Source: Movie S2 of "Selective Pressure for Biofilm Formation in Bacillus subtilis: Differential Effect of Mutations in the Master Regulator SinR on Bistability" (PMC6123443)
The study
The authors grow Bacillus subtilis in microfluidic chambers and use time-lapse microscopy to follow motility and biofilm gene expression in single living cells. They compare wild type with a mutant lacking YmdB, a phosphodiesterase implicated in the choice between the two gene programmes.

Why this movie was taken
It is the ymdB deletion mutant (strain GP2551), the counterpart of a wild-type movie. The cells carry two promoter reporters: Phag-CFP (motility genes) and PtapA-YFP (biofilm genes). The flagellin gene hag is deleted so that cells do not swim. It is a single panel merging phase contrast, CFP and YFP; the display colours are not stated, but blue is presumably CFP and YFP is probably yellow. Cells grow at 37°C with a continuous supply of LB medium in a chamber of 80 by 90 µm. One image every 9 min for 531 min; no clock is printed. Scale bar 10 µm.

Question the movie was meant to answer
In growing cells without YmdB, which cells express the motility reporter, the biofilm reporter, both or neither, and does this change over time?

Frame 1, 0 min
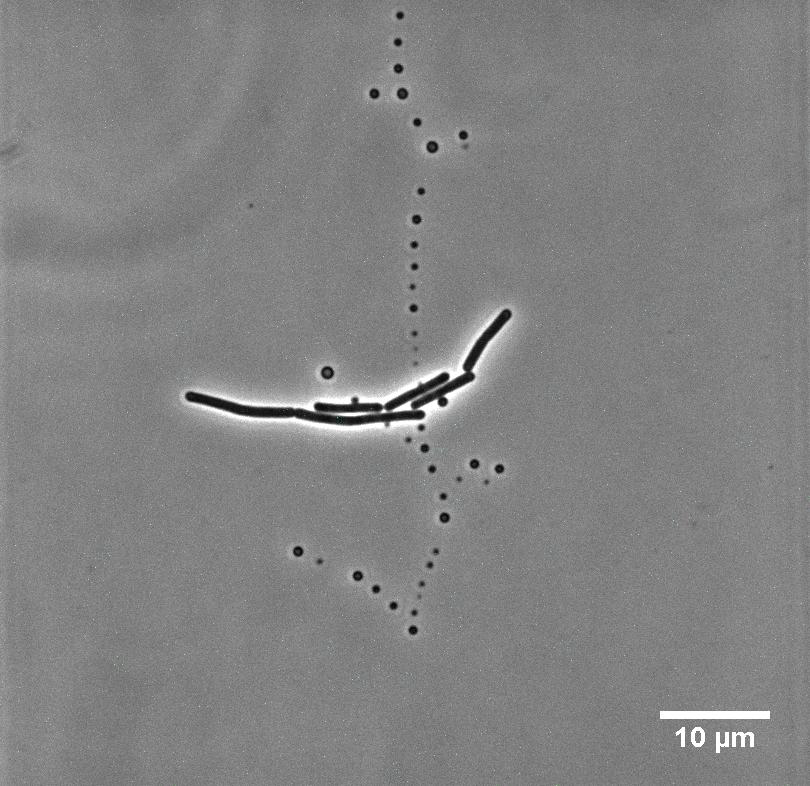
The system is a small founder group of *Bacillus subtilis*, in which each cell can run one of two largely opposed programmes. From other work, SigD with its RNA polymerase transcribes *hag* and the autolysin genes that let daughters separate and swim. SinR represses the *tapA* operon, which encodes matrix fibre proteins. When SlrR accumulates, it binds SinR, which relieves *tapA* and helps shut down *hag* and autolysins, so matrix-producing cells tend to stay chained. YmdB is needed for normal biofilm gene expression, and its loss is reported to favour *hag*. Here *ymdB* is deleted, so the test is whether any lineage still activates PtapA-YFP, or whether Phag-CFP dominates. Because *hag* itself is missing, Phag-CFP reports promoter activity, not swimming, and descendants should stay near their relatives.

At the start, about six rods lie end to end or side by side in an otherwise open chamber, with ample room to grow. Four are roughly 6 µm long; two joined ones are about 10–12 µm and probably contain septa that phase contrast does not resolve. No cell shows clear CFP or YFP signal, so all appear to be in neither state, although weak expression could fall below the display threshold.

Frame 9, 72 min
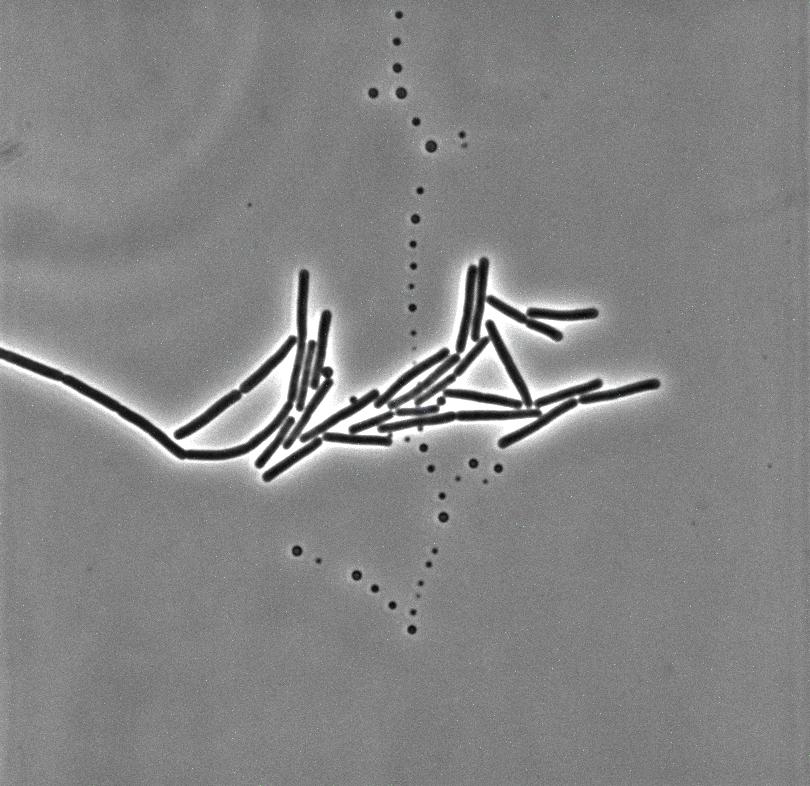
The founders are in rapid exponential growth, and the group is now about 30 rods. Total cell length has risen four- to fivefold in 72 min, a doubling time of roughly 30-35 min, as expected with fresh LB. Neither CFP nor YFP is visible in any lineage. Cells dividing this fast would also dilute any stable reporter made earlier, so weak promoter activity cannot be excluded; the paler crowded cells probably reflect phase contrast, not reporter.

Most daughters separate. Growing end to end, they push on each other, hinge sharply at their shared poles (first in the outer founder by 27 min, then in the middle lineage by 36-45 min) and slide alongside relatives. Autolysins probably cut the septal wall while elongation supplies the force. One outer lineage instead stays joined as a chain, its tip pushed out of view. Without YFP, this chaining is not evidence of the matrix state. New junctions within both long founders support the hidden septa suspected earlier.

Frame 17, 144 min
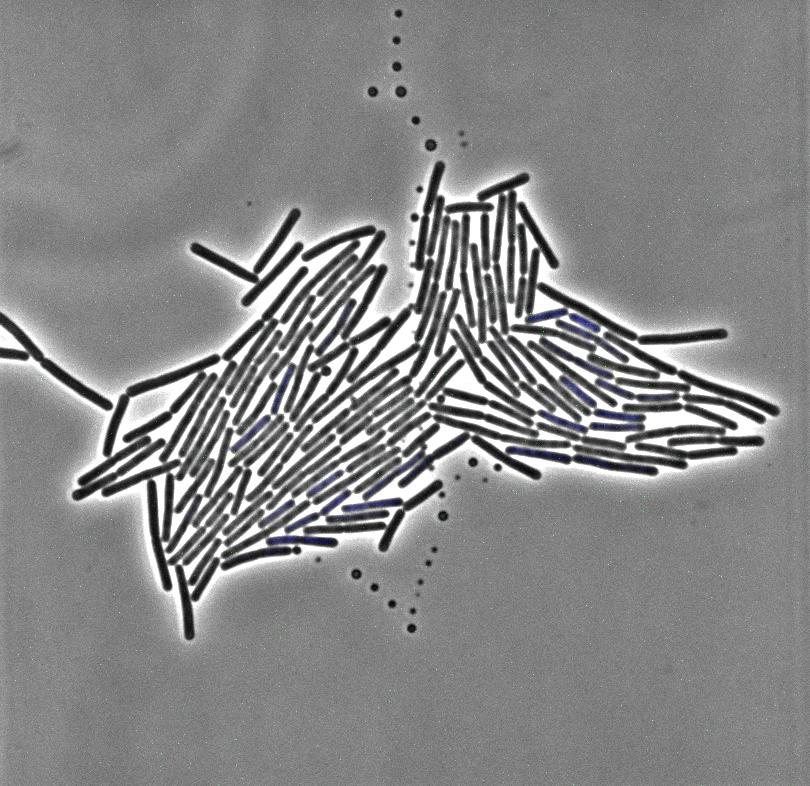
Individual cells are now switching on the motility promoter while most of their neighbours in the same medium stay off. Phag-CFP first shows faintly in one middle-lineage rod at 81 min and marks an end-to-end pair there by 99-108 min, then largely fades by 117 min. Other cells turn on in both outer lineages by 108 min, and by 144 min perhaps 20 of roughly 200 cells are weakly positive. Onsets scattered across lineages fit independent, stochastic rises in SigD activity, and positive end-to-end pairs suggest that sisters inherit SigD, CFP or both. The early fading is about threefold in 9 min, whereas growth dilutes a stable protein by less than a fifth in that time. Promoter shutdown plus dilution therefore cannot explain all of it; the pair probably sat barely above the display threshold, so a true pulse is possible but not shown. No cell shows PtapA-YFP, so the cells without CFP are in neither visible state.

Growth remains fast, with cell number rising about sixfold as long rods divide. The outer chain buckles at its junctions and its cells fold alongside each other, further evidence against a stable matrix chain.

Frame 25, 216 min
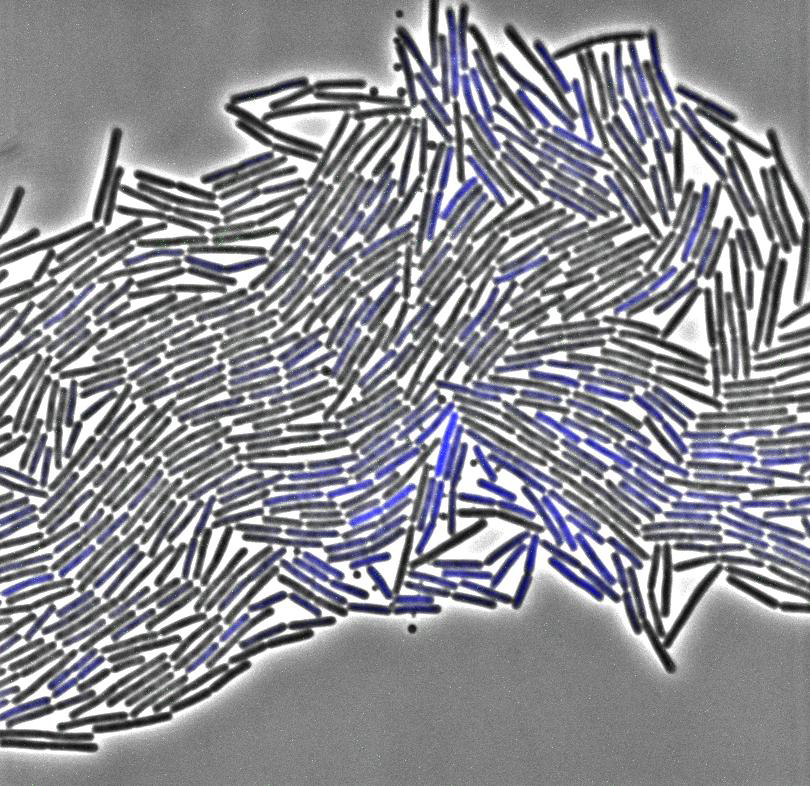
Motility-promoter activity is now spreading as family groups rather than isolated cells. Phag-CFP strengthens sharply between 153 and 171 min, and by 216 min roughly a third of the several hundred visible cells are positive. Some bright families at the junction between lineages keep their signal from 171 to 216 min while growing and dividing. Dilution alone would more than halve a stable reporter in that time, so these cells must still be making CFP. Activation can thus outlast a generation, probably because daughters inherit active SigD, which in other work feeds back positively on its own operon (PMC13277317). A slight dimming near 198 min affects all families together, so it is probably an imaging change, not promoter shutdown.

Many neighbours stay dark, even beside bright cells, and much of the colony edge is dark too, so a simple position or nutrient cue explains this poorly. One rod in the upper outer lineage carries a very faint PtapA-YFP signal from 180 min, clearest from 198 min and spread over two end-to-end cells by 216 min, with no CFP. SinR repression may have lapsed there briefly and weakly; every other cell is either Phag-on or in neither visible state. Continued growth pushes cells out of view, so counts now underestimate proliferation.

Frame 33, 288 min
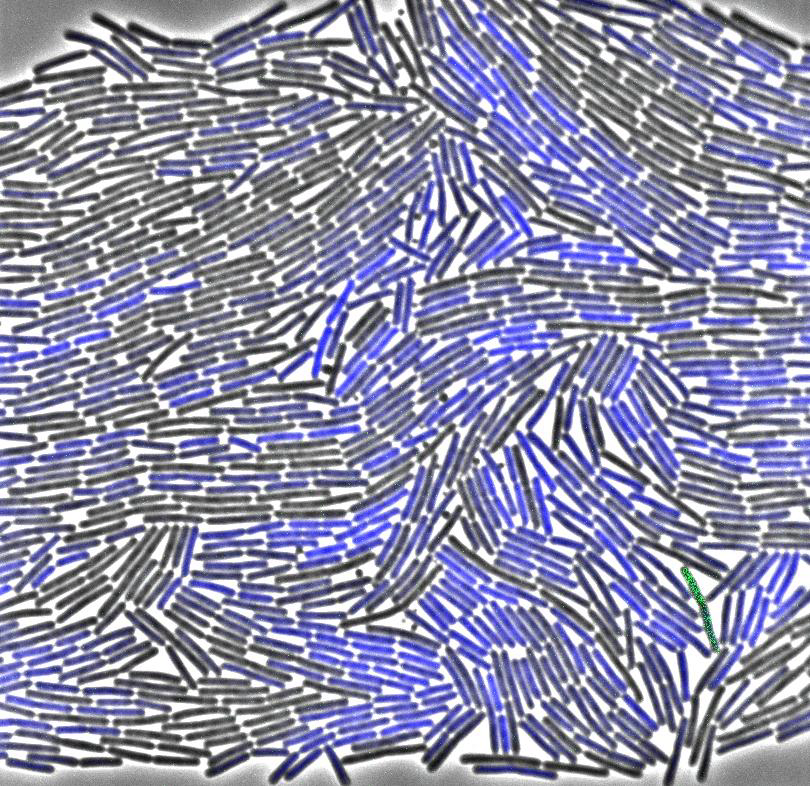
The motility programme is consolidating across families: roughly half or more of visible cells are now Phag-CFP-positive, and many families have brightened while still dividing. A bright group near the upper junction keeps its signal from 243 to 288 min as it lengthens into a row beside nearly dark rows. CFP synthesis must therefore outpace dilution, which supports inherited SigD activity. A dark block in the upper outer lineage, surrounded by positive families, still argues against a simple position or nutrient cue. The faint YFP pair there fades by about 234 min, as expected if a brief lapse in SinR repression ended and growth diluted the YFP.

One roughly 10 µm rod among CFP-positive families is the first with strong signal in the presumed YFP channel. A trace is present at 279 min and brightens several-fold by 288 min, over only weak CFP. The cell may have crossed the PtapA display threshold after SinR repression lapsed, which would mean that losing YmdB makes matrix activation rare, not impossible. The grainy signal and fast rise also fit autofluorescence from a dying cell; persistence and inheritance by daughters would favour true promoter activity.

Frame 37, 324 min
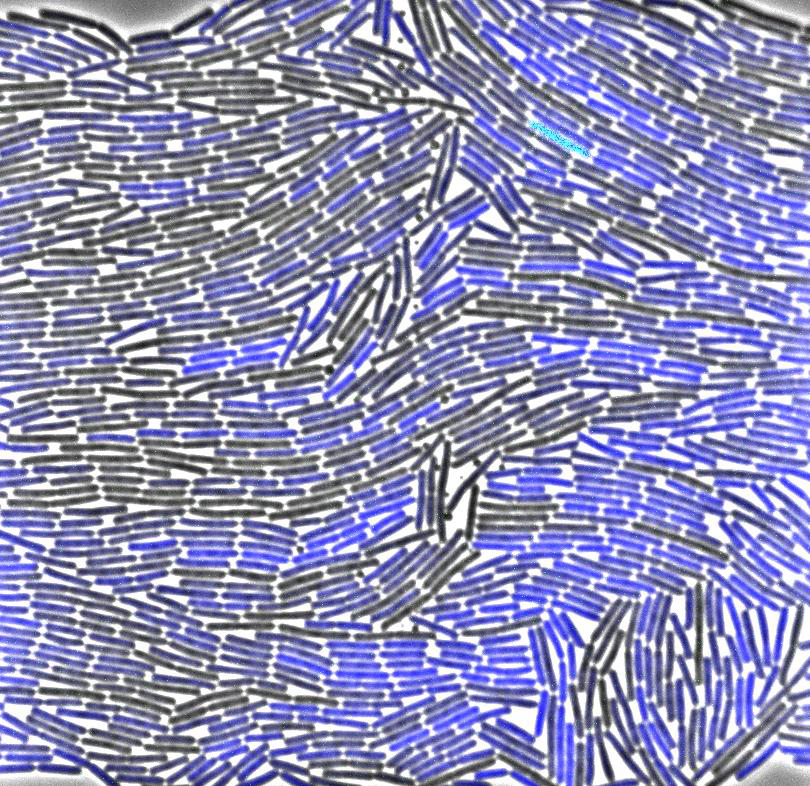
Matrix-promoter activation now looks real but rare in cells lacking YmdB. The first bright YFP-positive rod brightens further while lengthening from about 10 to 12 µm in 9 min and resolves into two end-to-end cells by 297 min, one brighter than the other. Such growth argues against the autofluorescent dying cell considered earlier. Both cells also show weak CFP. Crowding pushes the pair out of view after 315 min, so inheritance beyond one division is untested.

Two more cells, far apart, switch on PtapA-YFP. One, among weakly positive or dark relatives in the opposite lineage, starts faint at 297 min, brightens more than threefold by 315 min and then leaves view; it has no detectable CFP. The other, within a CFP-positive family, appears at 315 min and nearly doubles by 324 min. These scattered onsets fit chance lapses in SinR repression. The last cell carries both signals, which could mean overlapping programmes, or stable CFP outlasting *hag* shutdown.

Phag-CFP meanwhile spreads, now reaching much of the formerly dark upper block, though dark rows persist beside bright ones.

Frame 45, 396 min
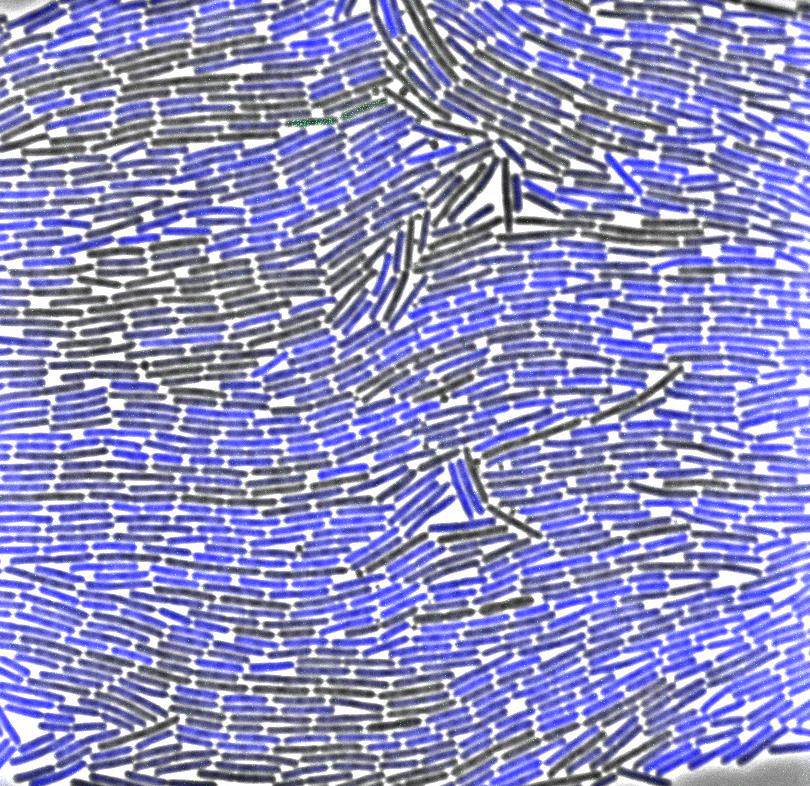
Most lineages now run the motility programme: perhaps three-quarters or more of visible cells carry Phag-CFP, and formerly mixed middle and lower families have become nearly uniform. Inherited SigD activity and new onsets probably both contribute, since growth also pushes older families out of view. A dark block in the upper outer lineage persists, as do dark files near the junctions. One such file stays joined end to end without YFP, consistent with low SigD and little autolysin rather than matrix commitment.

The double-positive cell brightens by 333 min and divides by 351 min into two similarly bright daughters, which leave view by 369 min. Both inherit strong PtapA-YFP, supporting true promoter activity, though not several-generation memory.

Another faint YFP signal appears in the upper lineage at 360 min and occupies two end-to-end cells by 396 min, with little CFP. SinR repression may have lapsed only partly there. Matrix activation thus remains rare and can occur with or without visible Phag-CFP.

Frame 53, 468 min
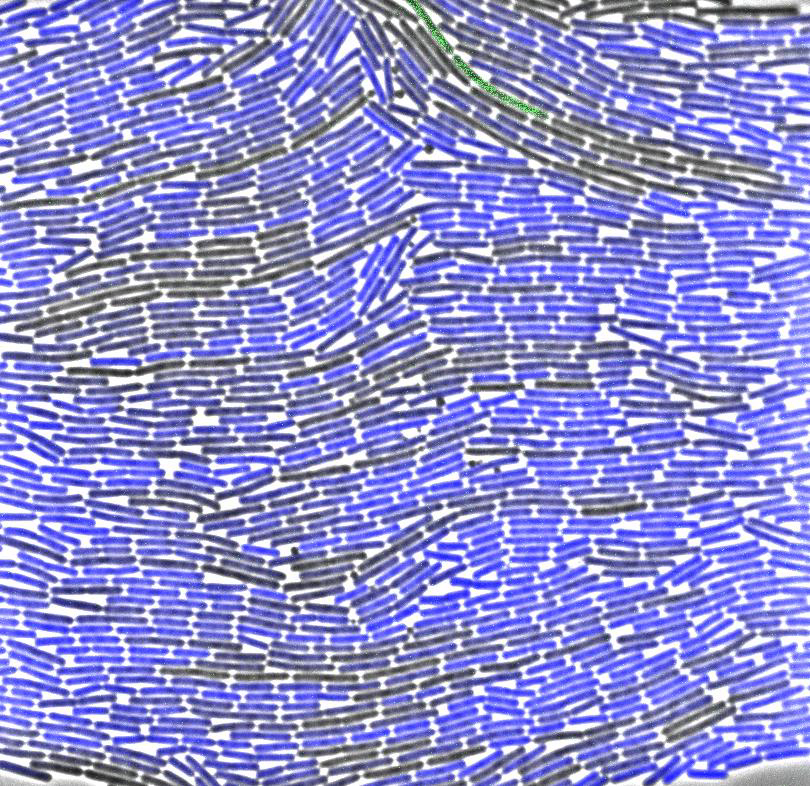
The motility state still dominates, with Phag-CFP now in perhaps 85-90% of visible cells. The dark block in the upper outer lineage has thinned to a few files as neighbours gain weak CFP. Dark files persist elsewhere, so some lineages remain in neither visible state.

The faint YFP pair becomes the first matrix-like chain here, even as its *tapA* activity ends. YFP is highest near 396 min, falls more than twofold by 423 min and leaves only traces by 450 min, fitting shutdown plus dilution by growth. Its descendants stay end to end in one file, about 13 µm long at 414 min and over 30 µm at 468 min, with little or no CFP.

A second YFP lineage is in view at the upper edge by 414 min and its signal density doubles by 432 min, so the promoter was still ramping up. Density then holds to 459 min while the cells lengthen, which requires continued synthesis, and drops by about a third by 468 min, the first hint of shutdown. The visible chain grows from about 4 to nearly 20 µm, partly by moving into view, without clear CFP. Both chains are consistent with SlrR holding SinR and lowering autolysins, but neighbouring dark files also stay aligned, so chaining is not specific to this state.

Two CFP-dark cells in the lower lineages swell by about 405 min and fade to ghosts by 432-441 min, probably lysis.

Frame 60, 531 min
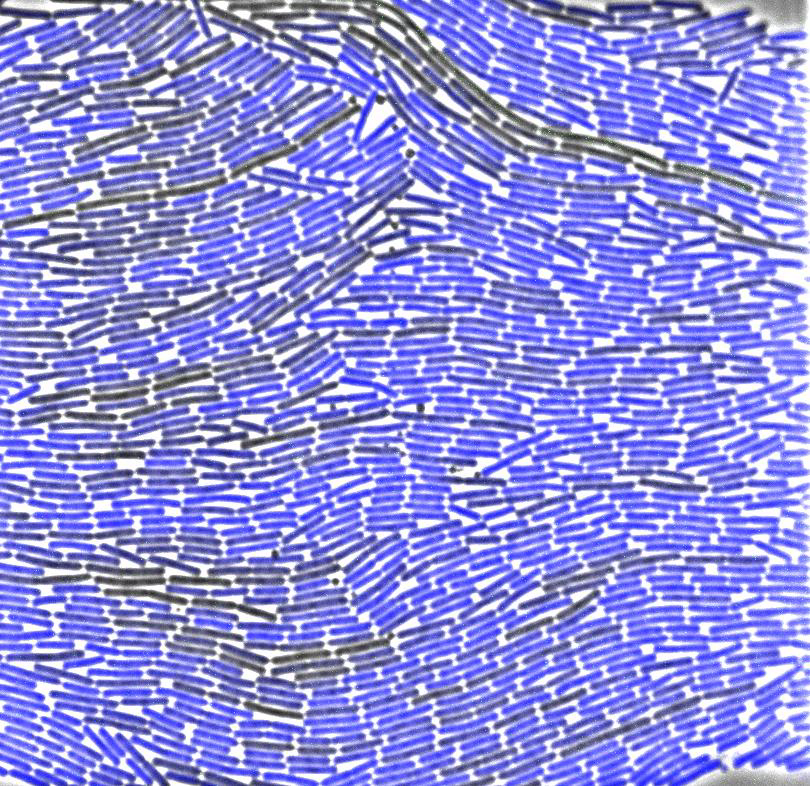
The matrix episode is ending even as the motility programme tightens its hold. The YFP-positive chain, already dimming at 468 min, loses about three-quarters of its remaining signal density by 513 min and keeps only a faint trace at 531 min. It lengthens from about 20 to over 30 µm of visible chain by 504 min before its leading end nears the field edge. Growth alone would only about halve the density by 513 min, so *tapA* has probably shut off or weakened, with the display threshold exaggerating the loss. The cells remain end to end without clear CFP. So does the file left by the earlier faint YFP family, still unbroken about 80 min after its last traces of YFP. Losing *tapA* activity therefore does not immediately restore *hag* expression or separation. Residual SlrR–SinR could still restrain *hag* and autolysins, though low SigD alone would also explain this.

Phag-CFP now marks roughly 90-95% of visible cells, as formerly dark files beside the chain and in the outer lineage gain signal, and the typical cell is about a third brighter than at 468 min. Growth continues, with a doubling time near 45 min, so this is not accumulation in arrested cells. Scattered dark files remain. Without YmdB, motility expression thus spreads to a large majority, while matrix expression stays rare and transient, but not impossible.

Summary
*B. subtilis* cells choose between opposed programmes. From other work, SigD drives *hag* and autolysins for separation and swimming. SinR represses *tapA*, and SlrR bound to SinR relieves that repression and restrains *hag*. In this colony without YmdB, the system drifted strongly toward motility. The founders showed neither reporter at 0 min and doubled about every 35 min early on; growth later slowed to a doubling near 45 min but did not stop. Phag-CFP first appeared in single cells and pairs at 81-108 min. From 153-171 min whole families lit up and stayed bright while dividing, so CFP synthesis outpaced dilution, probably through inherited SigD activity. Positive cells rose from about a tenth at 144 min to half or more at 288 min and roughly 90-95% at 531 min. PtapA-YFP was rare: one very faint pair at 180-234 min, then scattered brighter cells from 279 min. Two families became joined files: one weakly YFP-positive from 351 to about 450 min, the other bright from 432 min and dimming from 468 min to a trace at 531 min. Growth pushed cells out of view, so fractions describe only the remaining cells.

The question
Growing cells without YmdB begin in neither visible state, and most then come to express the motility reporter alone. A shrinking minority stays dark, mostly in families or files. Matrix expression is rare and transient: six families show PtapA-YFP (180-234, 279-315, 297-315, 315-360, 351-450 and 414-531 min). Four have little or no CFP, one has weak CFP, and one cell and its daughters carried both signals strongly (315-360 min). The frames at 0, 144, 288, 396 and 531 min show the change. The wild-type movie supports a role for YmdB in the matrix part: there, YFP chains cover about a fifth of cell area by 256 min, against at most about 0.3% here. The late rise of CFP is less specific, because most wild-type cells also become CFP-positive, although that colony nearly stops growing. This compares one chamber of each strain whose display scaling may differ; thresholds blur "neither" and stable CFP blurs "both".

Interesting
1. The motility fraction and brightness keep rising in continuously fed, growing cells. Switching on may be easier than switching off, or stable CFP may still be approaching steady state, helped by the modest slowing of growth; crowding could also contribute. The rise is clear, the cause uncertain. Lineage tracking with measured switching rates, and a short-lived reporter, would separate these.

2. Dark files often stay joined end to end without YFP, notably at 396 and 531 min. At least one descends from a family that had faint YFP earlier, so some dark files may be past matrix cells; others may simply have low SigD and few autolysins. I am moderately confident of the association, but crowding also aligns cells. A membrane stain and a *lytF* reporter would test it.

3. Two matrix-like files lose YFP without gaining visible CFP by 531 min, one of them for about 80 min. Residual SlrR–SinR may outlast *tapA* activity, making exit a two-step process; low SigD alone could look the same. This rests on two lineages, so confidence is moderate at best. Longer tracking with a tagged SlrR would test it.

